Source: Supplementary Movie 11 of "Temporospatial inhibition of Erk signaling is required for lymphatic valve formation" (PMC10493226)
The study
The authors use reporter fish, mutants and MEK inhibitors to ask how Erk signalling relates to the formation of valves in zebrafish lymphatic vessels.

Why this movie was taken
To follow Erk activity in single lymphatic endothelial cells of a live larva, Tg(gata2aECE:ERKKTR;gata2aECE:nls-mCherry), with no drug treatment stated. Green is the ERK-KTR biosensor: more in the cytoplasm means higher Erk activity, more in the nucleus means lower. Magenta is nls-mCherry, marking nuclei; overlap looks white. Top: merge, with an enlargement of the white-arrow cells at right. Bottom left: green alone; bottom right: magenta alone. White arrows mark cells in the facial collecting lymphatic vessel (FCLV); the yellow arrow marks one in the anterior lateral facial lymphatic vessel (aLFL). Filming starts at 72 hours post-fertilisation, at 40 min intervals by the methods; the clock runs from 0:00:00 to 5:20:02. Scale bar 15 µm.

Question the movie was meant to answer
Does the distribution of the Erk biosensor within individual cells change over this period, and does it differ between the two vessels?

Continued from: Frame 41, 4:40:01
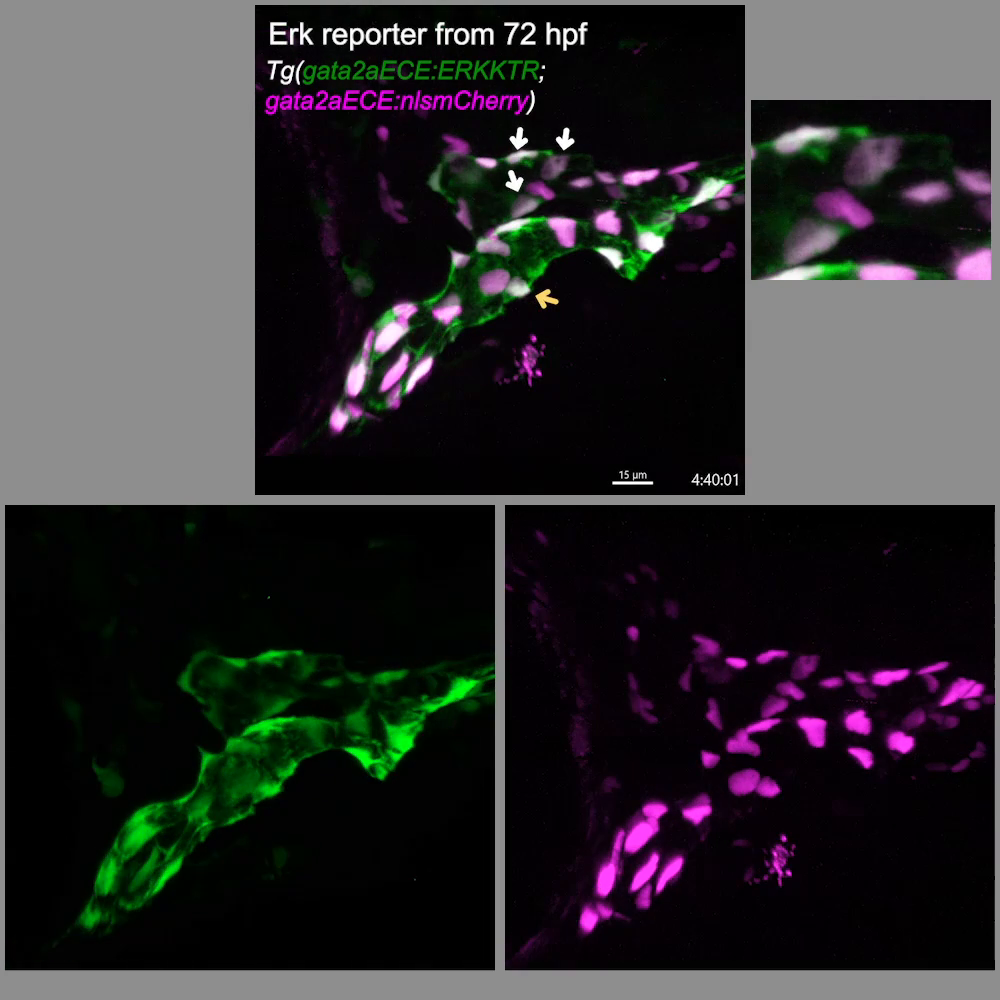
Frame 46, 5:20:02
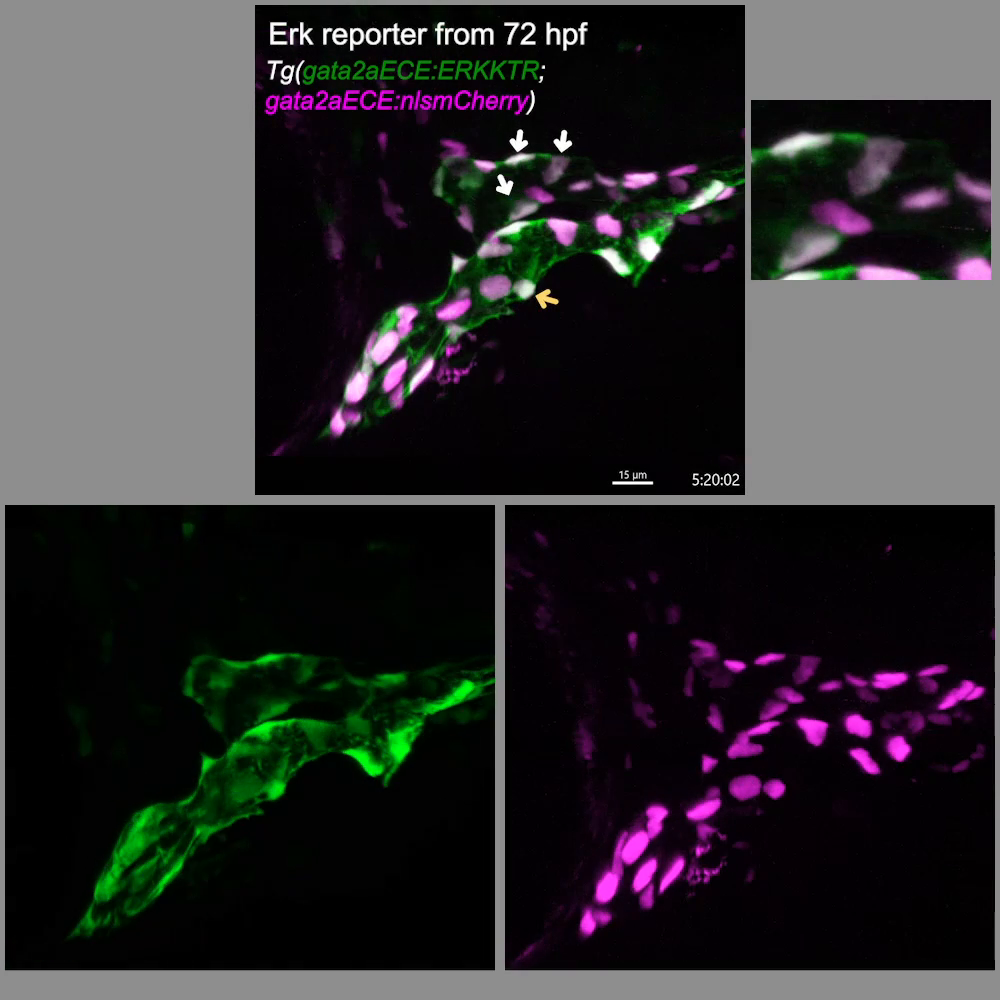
The marked cells in both vessels end the recording in a low-to-intermediate Erk state. In the FCLV, the first nucleus stays KTR-rich, the second has narrowed and reaches its highest KTR balance of the movie, and the third regains most of the KTR it had lost, while their unmarked neighbour stays mCherry-dominated. The marked aLFL nucleus is now small, round and clear of the oval nucleus, and strongly KTR-positive; the oval one remains mCherry-rich. The aLFL's far corner has drawn out into a longer point.

Over the whole movie, the marked FCLV cells gained nuclear KTR mostly in the first 40 minutes and then largely kept it, whereas the marked aLFL cell read low throughout. Two of its unmarked neighbours made a similar early gain but lost it again by 4:40. So an early fall in Erk is not unique to the FCLV, though its persistence might be; so few cells cannot establish a vessel-wide difference or a link to valve formation.

Outside the vessel, a granular mCherry-positive cluster that lay free below the aLFL now appears against its wall, about 30 µm away. If it is the same one, it moved at about 0.8 µm per minute and is probably a macrophage carrying engulfed material.

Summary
Lymphatic endothelial cells lining the two connected vessels each report their own Erk activity: active Erk drives the KTR out of the nucleus, and falling Erk lets it return. At 0:00:00, the marked FCLV cells differed: the first nucleus was already fairly KTR-rich, while the second and third were mCherry-dominated. By 0:40:02, all three had gained nuclear KTR relative to mCherry, by about a quarter to a third in the first and second and by more than half in the third, suggesting lower Erk. They then largely kept it to 5:20:02, with small dips in the second around 4:00:02 and the third at 4:40:01, beside an unmarked neighbour that remained mCherry-dominated. Such side-by-side differences suggest that signalling is set cell by cell; in other work, Vegfc-Vegfr3 input and phosphatase feedback set Erk activity, but neither is visible here.

The marked aLFL cell read low Erk throughout while its nucleus alternated between rod and wedge, thinned into points at 4:00:02 and became compact and round by 5:20:02. Two unmarked neighbours behaved differently: each gained KTR by 0:40:02, as much as the first two marked FCLV cells, then lost it, the lower oval one from 2:00:02 and the one near the upper wall mainly by 4:40:01, suggesting a temporary Erk dip. The aLFL wall remodelled throughout.

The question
The movie answers this partly. Biosensor distribution does change in single FCLV cells: all three marked nuclei, especially the third, gain KTR between 0:00:00 and 0:40:02 and stay above their starting balance to 5:20:02. This suggests an early Erk decrease that is then held. The marked aLFL cell shows little change, so the marked cells follow different time courses. The early gain is not FCLV-specific, however, because the two aLFL neighbours share it; what may differ is that it lasts in the marked FCLV cells and fades in those two. A vessel-wide difference is not shown: very few cells are compared, both vessels contain mixed cells, and the key change rests on one interval in which the tissue also shifted by about 3 µm and nuclei across the field gained about 9% KTR on average. All nuclei in both vessels need measuring in single optical planes; nuclear KTR over nuclear mCherry is a usable readout where endothelial cytoplasm cannot be outlined (PMC8175085).

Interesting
First, an unmarked FCLV cell beside the third marked cell keeps an mCherry-dominated nucleus throughout. It may sustain Erk or receive different local input. The contrast is clear; its meaning is uncertain, because low sensor expression would look similar. Measure KTR ratios with a phospho-dead control sensor, stain for phospho-Erk, and follow the cell's later fate with a valve marker such as Prox1.

Second, the marked aLFL nucleus becomes small and round without losing its low-Erk reading. The shape change is clear; its cause is not. In the paper's companion view of what appears to be the same larva at 6:00:02, it is still compact, intact, KTR-rich and set in the vessel wall, which makes death or detachment less likely, though not excluded. Longer, faster imaging with membrane, caspase and cell-cycle reporters would test this and preparation for division.

Third, a branched, granular mCherry-positive cluster creeps toward the aLFL, comes within about 3 µm of a thin endothelial process at 4:00:02, draws back by 4:40:01 as that process retracts, and a similar cluster touches the wall about 30 µm away at 5:20:02. It may be a macrophage interacting with the vessel, with low-to-moderate confidence; a pigment cell or mobile debris is not excluded. Image a macrophage reporter such as mpeg1, then deplete macrophages.

